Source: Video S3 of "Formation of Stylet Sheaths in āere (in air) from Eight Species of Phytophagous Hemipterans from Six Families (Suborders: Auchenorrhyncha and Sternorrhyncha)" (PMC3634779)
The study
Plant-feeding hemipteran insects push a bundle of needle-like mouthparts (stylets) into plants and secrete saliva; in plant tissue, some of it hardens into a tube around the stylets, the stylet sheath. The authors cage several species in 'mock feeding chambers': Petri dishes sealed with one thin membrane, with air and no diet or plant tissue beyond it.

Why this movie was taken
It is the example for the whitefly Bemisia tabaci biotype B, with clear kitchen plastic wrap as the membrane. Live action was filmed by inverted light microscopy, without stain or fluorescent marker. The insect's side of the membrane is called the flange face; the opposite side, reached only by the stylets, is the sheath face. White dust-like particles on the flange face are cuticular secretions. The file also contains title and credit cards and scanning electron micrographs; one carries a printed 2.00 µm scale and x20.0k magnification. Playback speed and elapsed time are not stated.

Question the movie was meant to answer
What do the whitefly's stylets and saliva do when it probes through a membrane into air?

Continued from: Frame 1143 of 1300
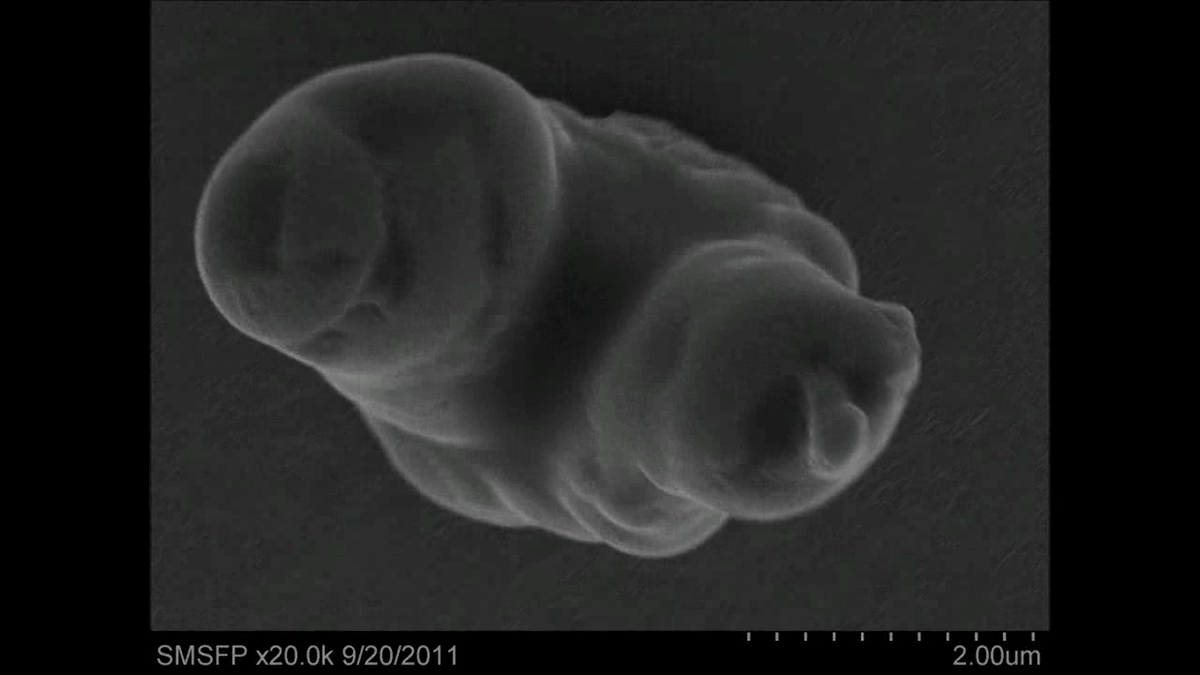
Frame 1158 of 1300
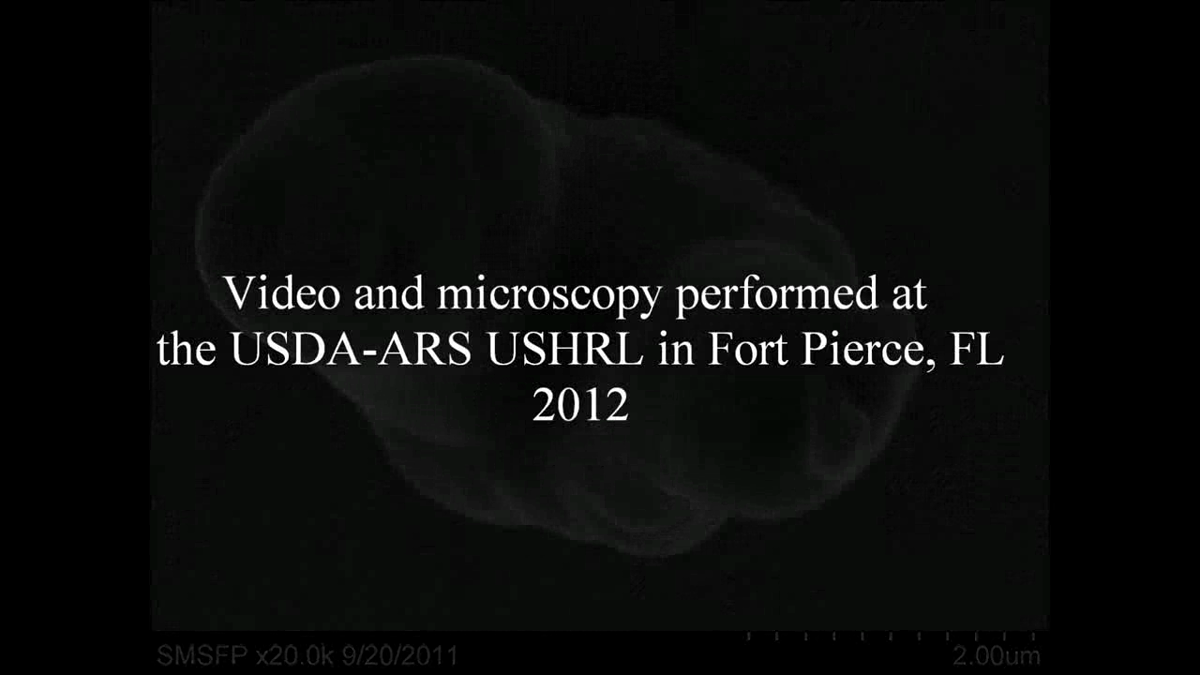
The whitefly's sheath does nothing further: both lobes, the folded base and the knob in the pit keep their outlines as the still micrograph fades behind the credits, so no saliva is lost or reshaped.

One earlier inference needs tempering. I took the bare film around the base as support for rapid gelling, but plastic wrap is water-repellent, so slow-setting saliva might also have stayed compact. The lobes and folds that survive as raised relief are better evidence that the saliva hardened, though they do not show how quickly.

The micrograph is stamped September 2011 and the credit reads 2012, which may only be the production date, so the filmed probe still cannot be matched to this sheath. The link between stylet movement and saliva release remains inferred from final shape.

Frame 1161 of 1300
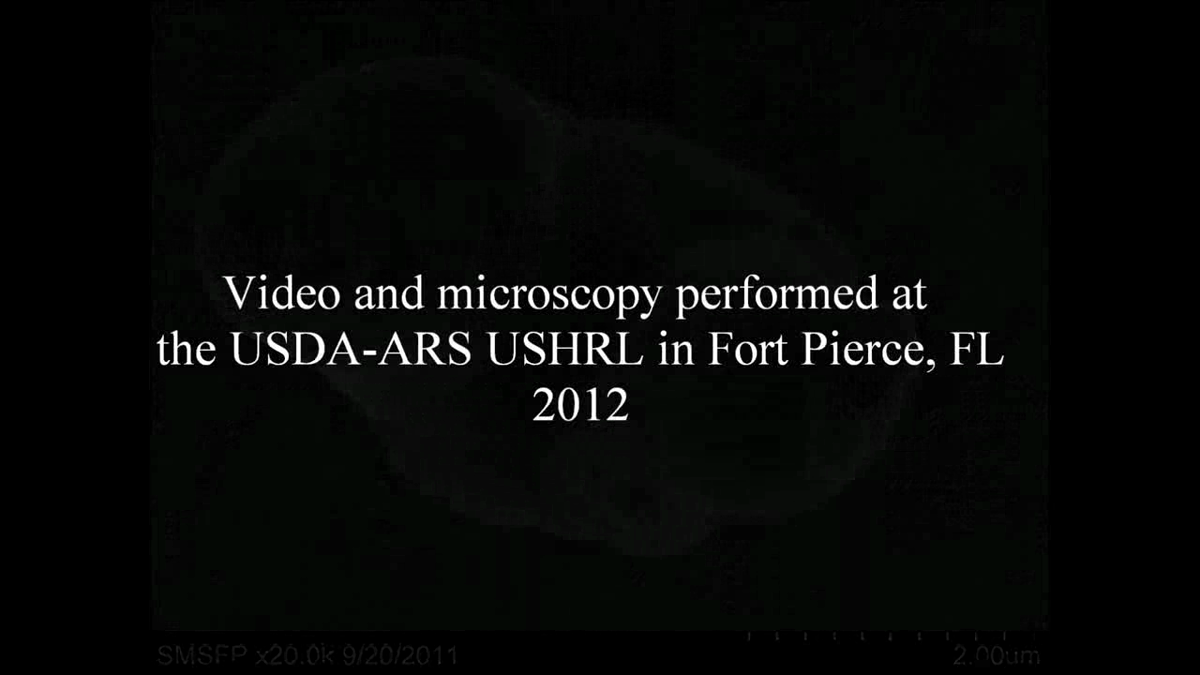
The whitefly's sheath does not change: its two-lobed outline stays in place as the still micrograph fades almost to black behind the credit. The folds and the knob-filled pit drop out before the outer edge only because they are fainter, so the hardened saliva has not smoothed or collapsed.

The movie therefore adds no more evidence on how the insect builds the sheath. It has shown a labium held at one site, a small saliva deposit that probably stands off the film into air, and finished sheaths with raised lobes. It has not shown a stylet stroke, a saliva pulse or the moment of setting. My picture of stylets advancing and partly withdrawing while saliva gels around their path remains a guess from the final shape.

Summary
A whitefly probes by resting its labium on a surface while head muscles push the stylets through its tip. The salivary canal opens near the stylet tips, so gelling saliva is laid where they emerge. No elapsed time is given, so I use frame numbers.

The whitefly, seen from below, appears by frame 150. By frame 312, focusing through the plastic wrap shows feet, wax particles and dark labial tip at about the same depth. The closer views follow one labial site, with the same film marks around it, from about frame 328 to 860. A pale fleck is already beside the tip at 328–352; at twice the magnification it is the glint captioned as the stylet sheath (465). Its place never changes. Whenever film and labial tip are sharp the glint swells and dims, and when they blur it becomes crisp (540–600, 600–648, 693–860), so it stands off the film. It is dimmer after 648 because the light fell.

Micrographs then show finished sheaths about 5 µm across: folds with an end bead and side stub (870–891), and two lobes on a shared base (1050–1161). The saliva had become solid enough to keep raised relief without plant walls. The movie did not show its release or setting.

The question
The movie answers partly. It supports the view that whitefly stylets cross the film and that saliva becomes a raised, solid sheath in air, without sap or plant tissue. The labium at one site (312, 450), the captioned glint (465, 600) and the repeated focusing sequence (600–860) support delivery at one puncture; the micrographs (870–1143) show the finished form best.

What the stylets do is not shown: none is resolved, and no stroke, withdrawal, saliva release or gelling is seen. The deposit was there from the first close view and did not visibly grow, so saliva came out before this filming or too slowly to see. How far the sheath projects cannot be measured, and the filmed probe cannot be matched to either micrograph.

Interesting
1. The first sheath has stacked folds, each with its own edge (870, 891). Saliva may come in pulses, each gelling before the next merges. In aphids each bead of the sheath is one drop, and lowering oxygen makes the drops merge and flatten (PMC3462764). The psyllid film of the same study captions the sheath as liquid at about 1:18 on its clock and stylet movement as restricted by 1:47. I am moderately confident in the layering and less so in the pulses, since drying can wrinkle a gel. Test: side-view high-speed imaging with electrical recording of probing, in air and in low oxygen, and cryo-SEM of undried sheaths.

2. One sheath has a side stub, the other two lobes on a shared base (870, 1050). The whitefly may partly withdraw its stylets and push again at another angle, searching even without plant cues. Aphid sheaths in diet also carry short side branches (PMC3462764). Confidence is low to moderate; neighbouring probes could fuse. Test: film single, timed probes, then section those sheaths to count canals and punctures.

3. Neither sheath shows a clear open canal; one end bead has a shallow recess and one lobe a knob-filled pit (891, 1050). Last saliva may plug the exit as stylets withdraw, perhaps sealing wounds in plants. Aphid sheaths keep an empty inner canal after withdrawal (PMC3462764), so a plug may be only at the end. Confidence is low, since drying could close it. Test: serial sections or dye entry, comparing interrupted with naturally ended probes.

